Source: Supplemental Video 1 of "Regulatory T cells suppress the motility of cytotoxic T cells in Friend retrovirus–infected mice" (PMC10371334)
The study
The authors use intravital 2-photon microscopy in the tibial bone marrow of living, anaesthetised mice to follow virus-specific cytotoxic T cells (CTLs) at several times during acute FV infection, and test whether regulatory T cells affect them.

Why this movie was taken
It is the representative example of automated CTL tracking. A mouse infected with FV received 1,000 FV-specific CTLs expressing tdTomato about 4 h later and was imaged 14 days after infection. Whether regulatory T cells were depleted in this mouse is not stated. Red: transferred CTLs; the mouse's own CTLs are not labelled. Grey: tibial bone (second-harmonic signal). Yellow lines: CTL tracks generated automatically in IMARIS, not a fluorescent marker. Single panel after a title card. Z-stacks about 228 µm deep were taken every minute or less; the printed clock reaches 0:30:00. Playback 5 frames per second. Scale bar 100 µm.

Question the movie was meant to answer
How do individual virus-specific CTLs behave in the bone marrow over time, in terms of speed, distance covered and path shape?

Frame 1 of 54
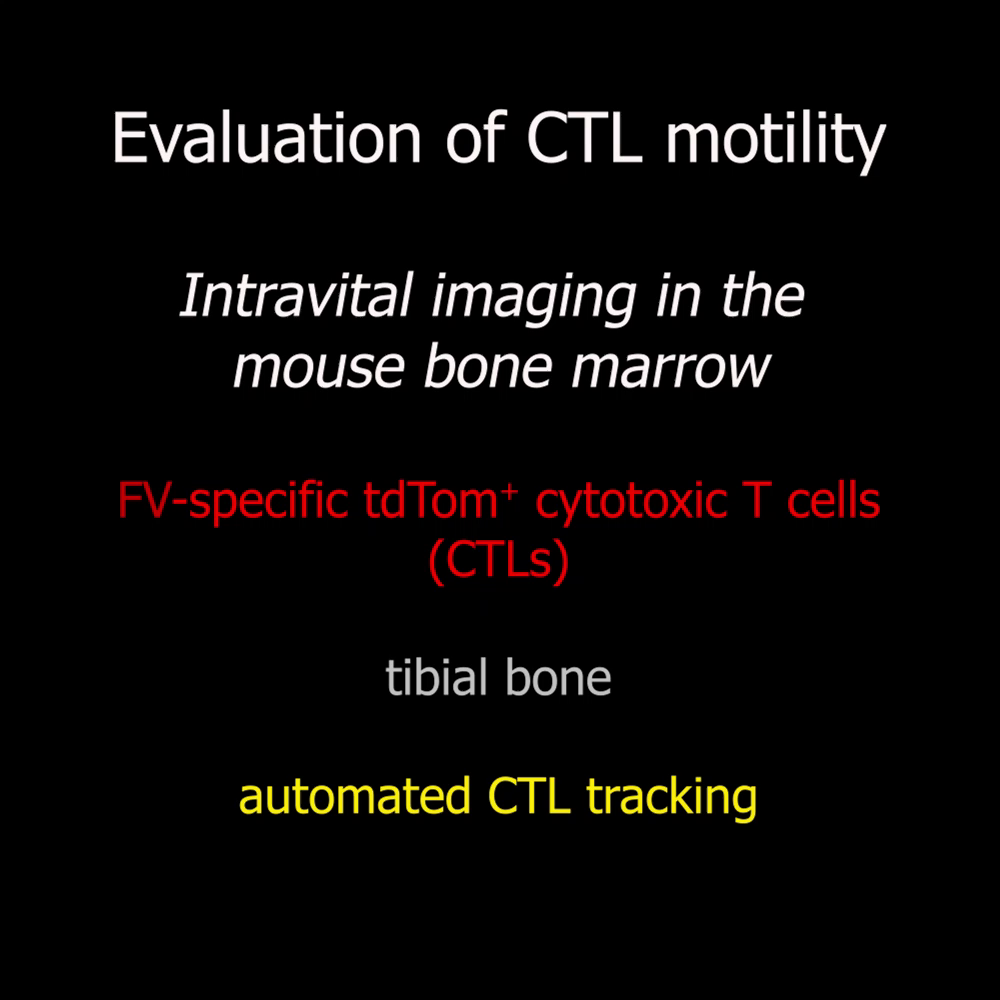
Friend virus is a mouse retrovirus that infects erythroid precursors, macrophages and other myeloid cells, B cells and CD4+ T cells. Erythroblasts make up much of the infected marrow in the first week; by day 14 they contribute less and myeloid cells more (PMC6381274). The bone marrow is thus both a blood-forming organ and a site of infection. CD8+ T cells that recognise a viral peptide on MHC class I multiply in lymphoid tissue, become cytotoxic T cells (CTLs), and enter the marrow through its sinusoids. There they crawl between packed haematopoietic cells by actin-driven amoeboid movement, guided by chemokines and adhesion molecules. In other infections, recognising a target usually makes a CTL slow or stop while it forms a synapse and releases perforin and granzymes, so speed and path shape hint at whether it is searching or engaged.

Only 1,000 tdTomato-expressing CTLs were transferred, so any sizeable labelled population at day 14 would probably be mostly their descendants. By then, other work on this virus finds that expanded regulatory T cells can dampen CTL function. Neither infected cells, regulatory T cells nor the mouse's own CTLs are labelled, so contacts with them can only be inferred.

The marrow is not yet in view: this opening frame only names the labelled CTLs, tibial bone and tracks, so it says nothing yet about CTL number, position or motility.

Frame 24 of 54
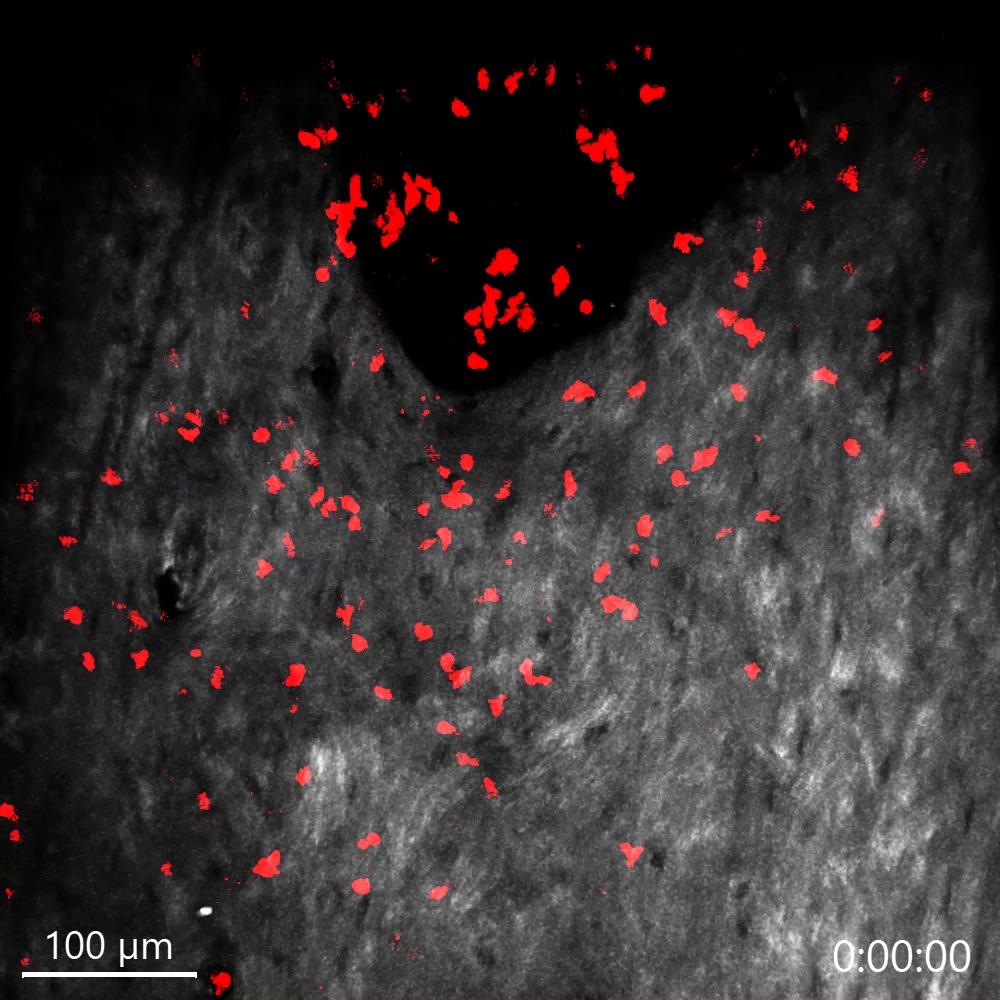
The transferred CTLs have evidently multiplied and settled in the marrow. Roughly a hundred tdTomato-labelled cells or small groups occupy this single field, about 0.6 mm across, equal to about a tenth of the 1,000 cells injected into the whole mouse. That strongly supports the earlier inference that these are mostly descendants, expanded by antigen-driven division.

Many CTLs are elongated or lobed rather than round, as expected of T cells crawling by actin-driven protrusion, although one time point cannot show who is moving. Those seen across the collagen-rich bone probably lie in marrow spaces beneath it, because the deep stack is shown flattened.

Several CTLs sit in tight groups within the bone-free gap, probably marrow. They may be gathering around infected cells or a shared niche, or be daughters of recent divisions. However, less overlying bone also makes CTLs there look brighter and larger, and overlap in depth can mimic contact.

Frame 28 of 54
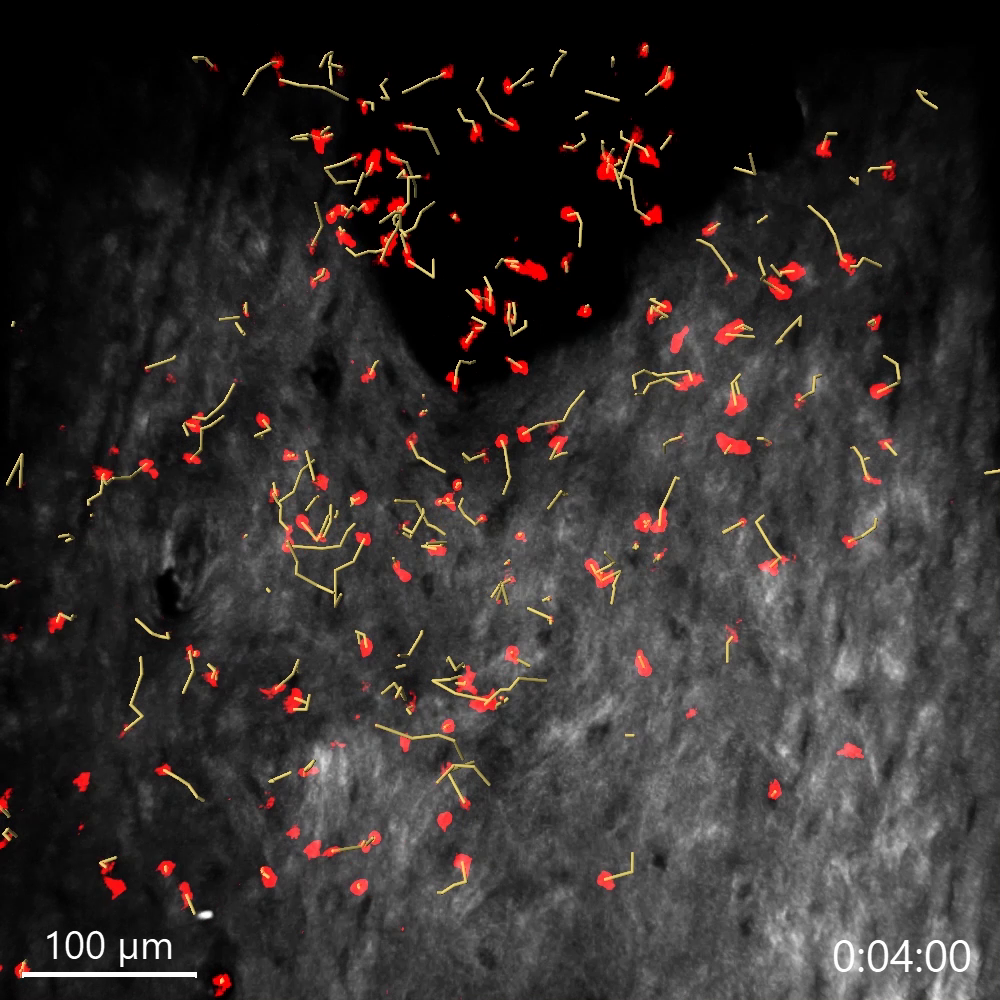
The CTLs are patrolling the infected marrow individually, at very different speeds. One just beneath the bone next to the gap crawls about 40 µm in 4 minutes, roughly 10 µm/min and several cell lengths. A rounded CTL inside the gap barely shifts over the same time. Neighbouring cells head in different directions while the bone stays still, so this is active crawling rather than tissue drift or shared flow.

The groups seen at the start are not all stable: at the gap's far side, one CTL pulls away from its cluster, and the central group loosens. Such brief meetings fit searching or passing through a crowded niche. Cells that stay put may be holding a synapse with an infected target or be adhering to stroma, but neither partner is labelled.

Many paths bend sharply, as expected for a turning, local search, although in dense areas some long, angular steps may be tracks swapped between neighbours. Four minutes is too short to call any cell arrested.

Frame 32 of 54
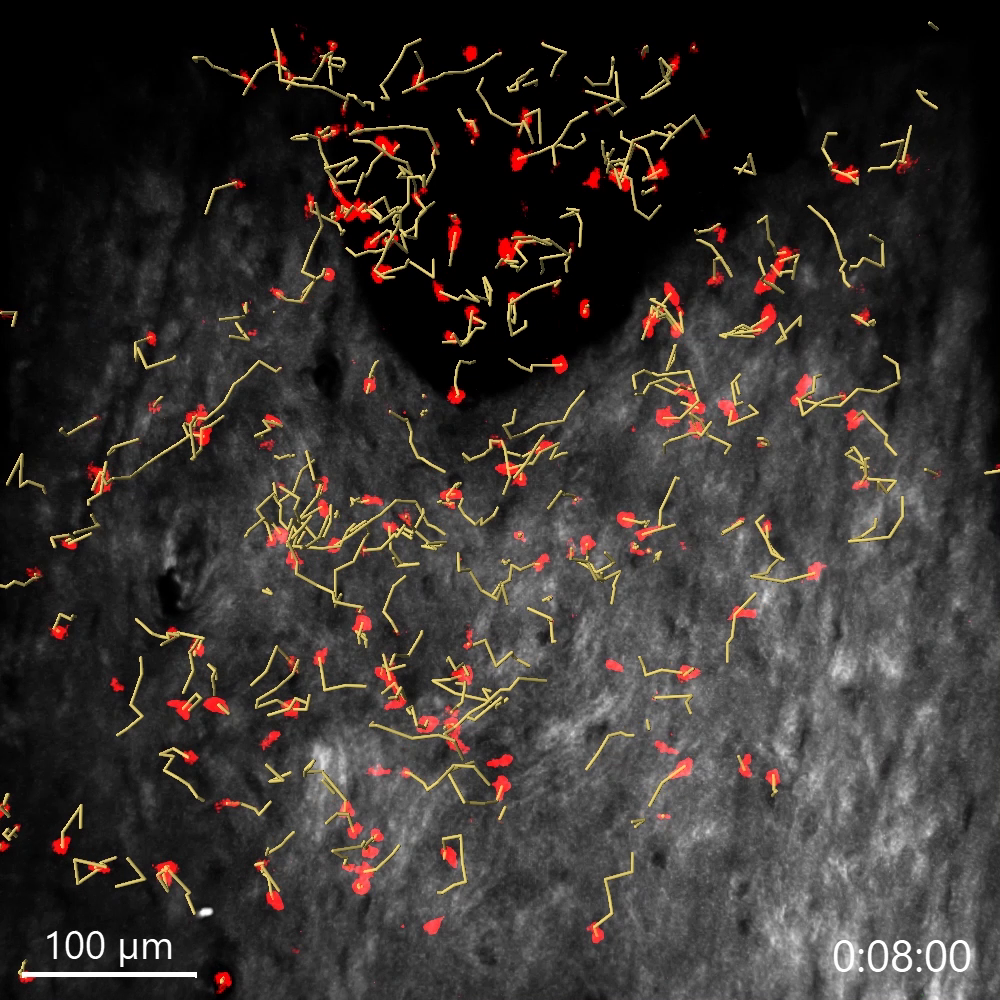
The CTLs keep switching between crawling and pausing, so speed is a changing state rather than a fixed trait of each cell. At the tip of the bone-free gap, a CTL that had turned and crawled there stays put from about 5 to 8 minutes. A neighbour travels about 25 µm along the bone margin, while the rounded CTL near the gap's side still barely moves after 8 minutes. Such pauses could be target contact, adhesion to stroma or reorientation before the next run; calcium or killing reporters would be needed to tell which.

Beneath the bone beside the gap, several CTLs converge by 6–7 minutes and partly separate by 8, supporting brief encounters rather than stable clusters, although depth overlap could contribute. Elsewhere, paths double back, which keeps the search local. CTL number looks similar; the denser tracks are accumulated history, and some outlast cells that left or were lost by the tracker.

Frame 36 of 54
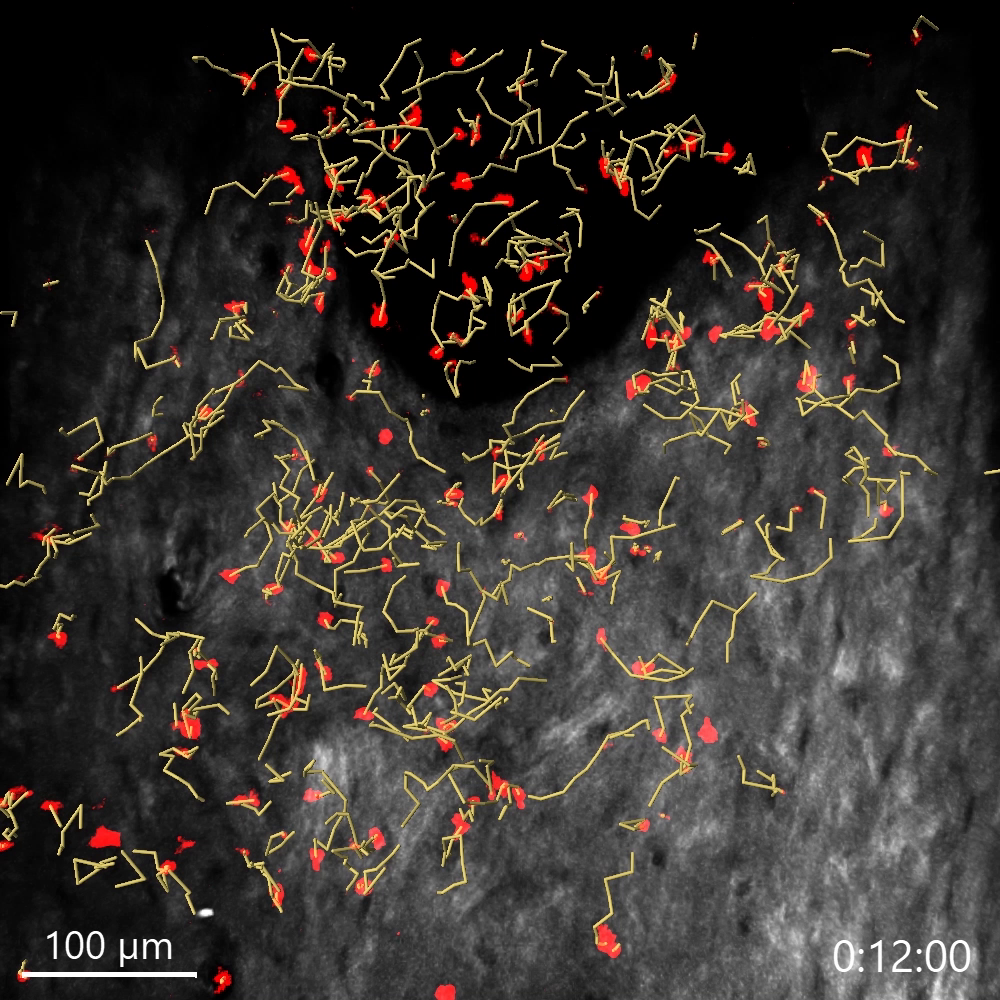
The CTLs still mix straight runs, pauses and tightly confined movement within the same marrow. Left of the gap, one beneath the bone travels roughly 60 µm fairly directly in 4 minutes (about 15 µm/min), while an elongated CTL inside the gap keeps a curving course at about 9 µm/min. A CTL at the gap's near edge waits until about 10 minutes, then runs about 20 µm in 2, so a pause is not necessarily lasting arrest.

Others stay local. Several rounded CTLs beneath the bone have shifted only a few micrometres in 12 minutes, probably held by a target or stroma. Far below the gap, one CTL slows and a second appears beside it at 9 minutes; the two then overlap, so the changing outline there is two CTLs meeting, or crossing in depth.

The rounded, nearly still CTL in the gap stays until about 10 minutes, then leaves only a faint remnant about 10 µm away. Depth loss is likelier than death, especially as the bone margin has receded by about 10 µm at the gap's tip while landmarks within the bone stay put, suggesting slow depth drift. Other CTLs appear without tracks, probably entering the imaged depth, so the tracked population is open.

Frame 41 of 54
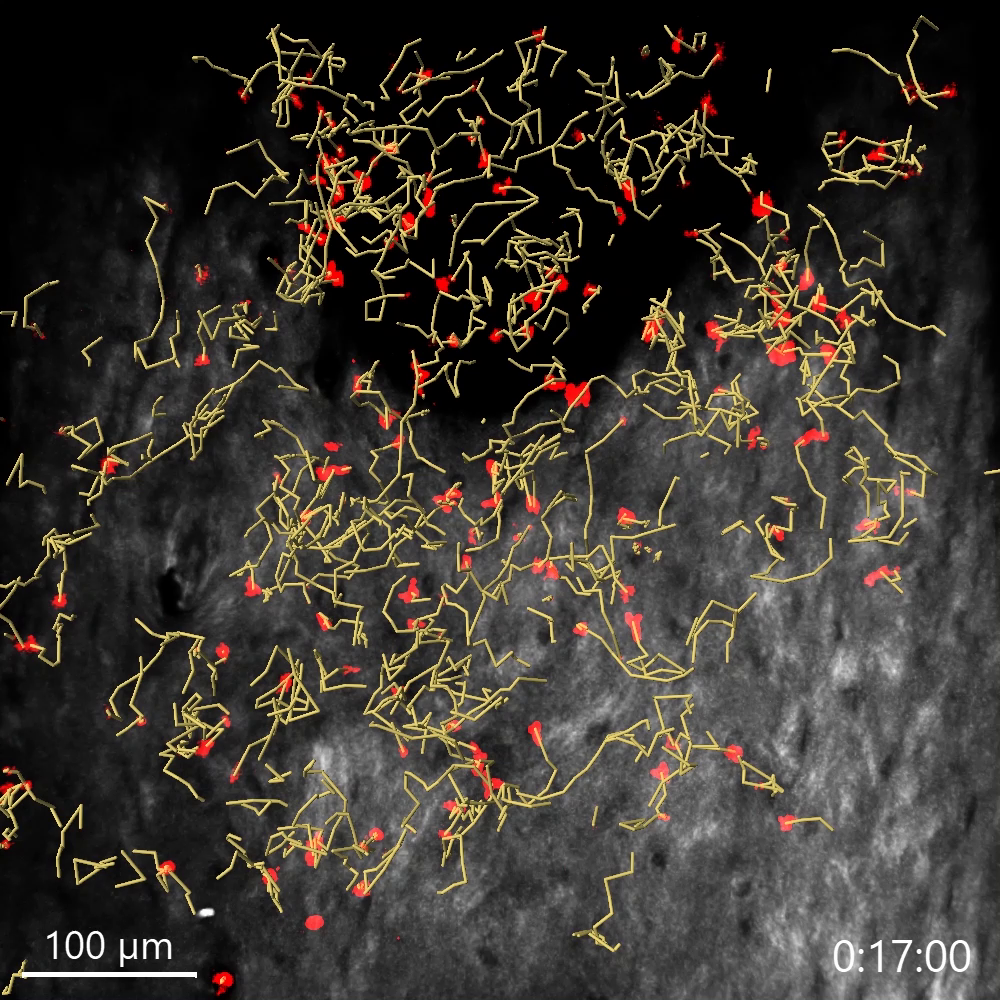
The CTLs still search without a shared direction, and pauses now link one run to the next. One beneath the bone below the gap crawls toward it, stalls at 14–15 minutes, then sets off at a new angle, covering nearly 50 µm in 5 minutes. Such stops probably reflect the rear and leading edge being rebuilt, or a brief check of a neighbouring cell; the lack of lasting arrest argues against a stable synapse, though in this study's movies with labelled targets a CTL can touch a target for minutes while still crawling.

Another CTL follows the gap's bone margin for about 35 µm and meets a second at 17 minutes. Bone-lining stroma or vessels might guide it, but neither is labelled. Beside the gap, CTLs crowd together again around 15 minutes while members keep shifting, consistent with a shared niche or infected focus, or overlap in depth. The two overlapping CTLs far below the gap part at 14 minutes, about 17 µm apart, and both are gone by 17, probably out of depth.

By contrast, a CTL in a dark pocket of the bone has kept its place and tail throughout, and several rounded CTLs elsewhere have hardly moved since the start. One at the gap's side began beneath bone and is now in the gap without moving: the bone margin receded past it, which fits slow depth drift. These cells could be engaged, confined or dying.

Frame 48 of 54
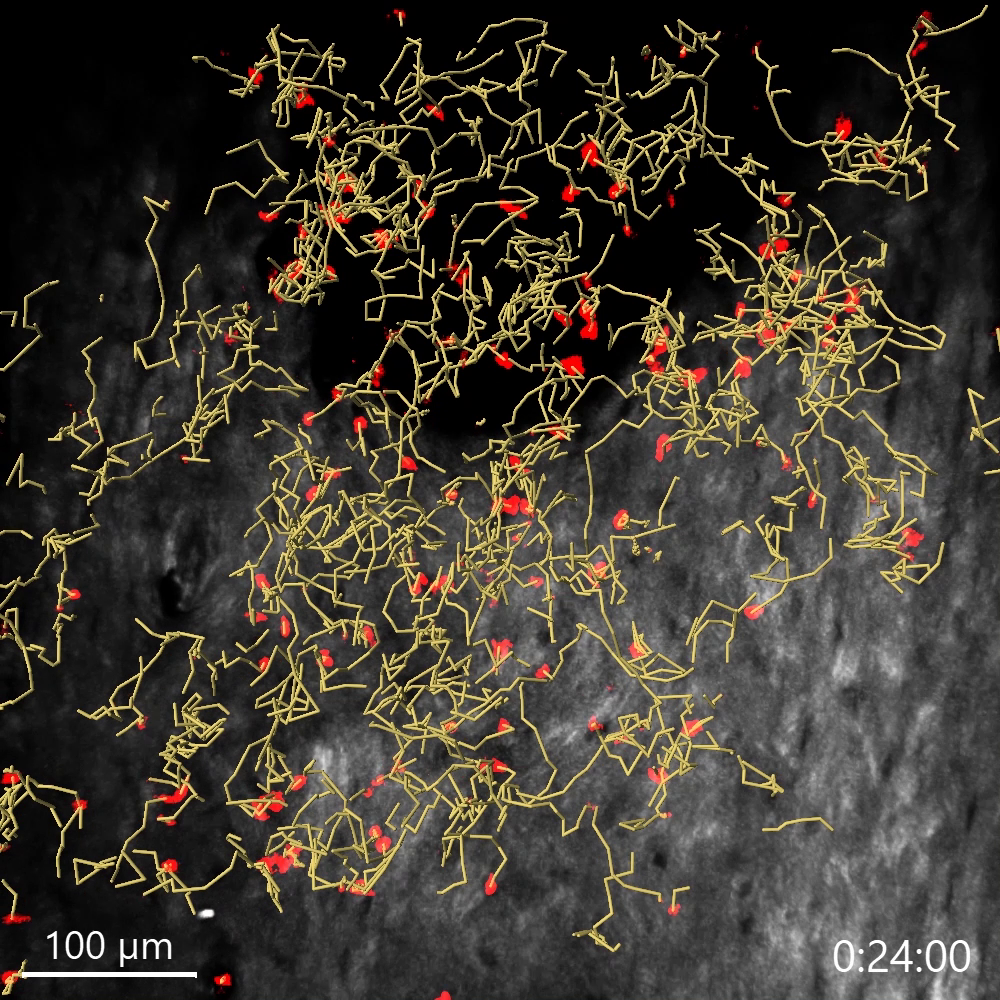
The CTLs now divide clearly into long-term site-holders and travellers. A rounded CTL beneath the bone below the gap shifts only a few micrometres from 17 to 24 minutes. It has been near this spot since the start: it moved about 12 µm between about 6 and 9 minutes and has since stayed within about 10 µm for some 15 minutes, far longer than the brief pauses. That fits a sustained contact with an infected target better than a simple change of direction, though adhesion to stroma remains possible. At least six other CTLs, mostly rounded, have also kept their places since the start.

The pair that met at the gap's margin stays together until about 21 minutes, then one site-holder remains, within about 20 µm of where they met. Several CTLs also gather along the nearby bone margin, perhaps drawn by a shared cue. By contrast, a CTL on the gap's far side, near the edge of the imaged tissue, adds a path of roughly 75 µm, running first and slowing near its end.

Together the crossing paths cover much of the marrow, yet a strip inside the gap stays almost free of both tracks and CTLs, possibly a vessel or a region without imaged marrow.

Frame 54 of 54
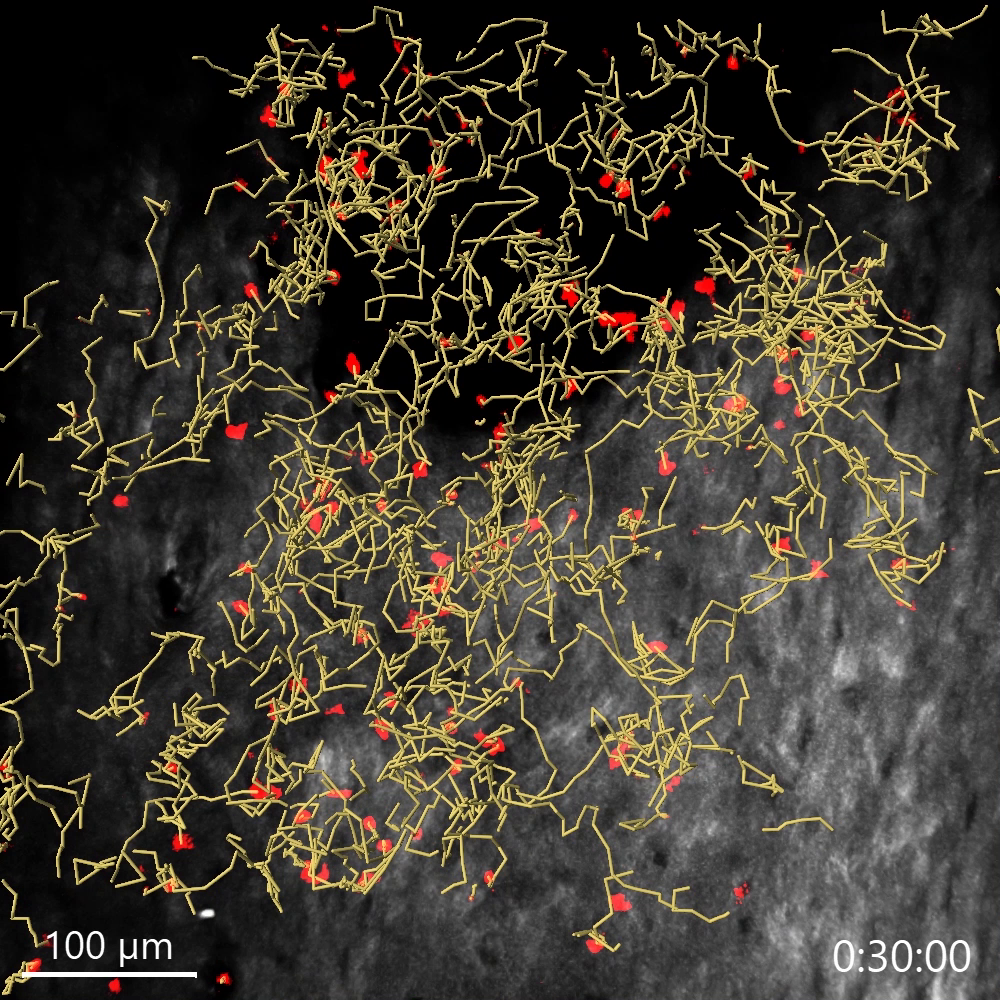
The CTLs are still exploring the infected marrow individually at 30 minutes, with no shared direction and no general arrest. One far below the gap crawls about 30 µm from 24 to 27 minutes, then slows. By contrast, the rounded site-holder beneath the bone stays within about 10 µm as its visible area shrinks. At least six other CTLs, scattered under the bone and at the gap's side, have moved less than about 10 µm in the whole half hour. That fits long target contact or adhesion, although some could be dying; dimming here more likely means a depth change, or cover by the drawn tracks, than death.

Inside the gap, several CTLs move near one another and crowd together by 30 minutes. From about 25 minutes they move into the strip I had called almost track-free, which weakens my idea that it was a vessel or lacked imaged marrow; it seems to have been open to CTLs but little visited.

Overall, the tangled paths show mostly local, repeated search mixed with straighter runs, pauses and a small arrested minority. In other systems this can balance scanning with killing, but no target death or regulatory T cell effect can be read here.

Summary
Virus-specific CTLs reach the infected marrow through the blood, then crawl by actin-driven protrusion among haematopoietic cells, reading MHC class I for viral peptide. At day 14, roughly a hundred tdTomato-labelled cells or groups occupied one field at the start, so the 1,000 transferred cells had almost certainly multiplied. By 4 minutes, neighbours were crawling in different directions, some at about 10 µm/min, while others barely moved. Up to 12 minutes, runs of up to about 15 µm/min alternated with pauses, and at least one paused CTL moved on. By 17 minutes, CTLs were meeting at the bone margin and regrouping beside it. A small minority never left: at least six CTLs stayed within about 10 µm for all 30 minutes, and another held one spot from about 9 minutes on, fitting target contact or adhesion. At 30 minutes the rest were still searching locally, without a shared direction or general arrest. The bone's inner landmarks stayed within about 2 µm, but the gap's margin receded from about 12 minutes on, even past a CTL that did not move, suggesting slow depth drift.

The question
The movie answers this partly. The CTLs behave differently from one another and over time: nearly stationary to about 15 µm/min, with displacements from under 10 µm in 30 minutes to paths of about 75 µm. In the first 5 minutes, most drawn one-minute steps are about 5–11 µm, in line with the roughly 7 µm/min reported for control CTLs at day 14 (PMC11089113), though the shortest steps are underdetected. Most paths turn sharply and revisit nearby tissue; fewer are straight. Frame 28 shows the speed differences, frames 36 and 41 runs, pauses and confinement, and frame 54 the accumulated local search. My values are flattened estimates, not the authors' averages. Missed cells, probable track swaps and depth loss limit individual histories. One mouse, without labelled partners or a comparison, cannot show killing or regulatory T cell effects. Nor can motion alone reveal engagement: in this study's movies with labelled targets, contact is marked both on a crawling CTL and on a confined one.

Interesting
1. CTLs repeatedly revisit certain patches, especially beside the bone-free gap and on its far side near the edge of the imaged tissue (frames 36–54). These may be infected foci or chemokine-rich niches. I am fairly sure of the reuse, though not that the same cells return; the cause is a guess. Reporter virus with labelled stroma and vessels, tested against randomised tracks, would help.

2. At least six CTLs stay put from frame 24 to 54 while others crawl past, including one with a fixed tail in a dark pocket of the bone. They could be engaged with targets, adhering to stroma, trapped or dying. Their positions are clear, their states unknown; the pocket cell's visible area shrinks late, which depth drift could explain. Labelled targets, a vessel dye, a death marker and a calcium reporter would separate these.

3. Few CTLs or tracks occur under the broad bright bone far from the gap. The marrow there might attract fewer CTLs, but thicker bone blocking signal is at least as likely. Confidence in a biological difference is low. Cleared-bone imaging of CTLs and infected cells would test it.

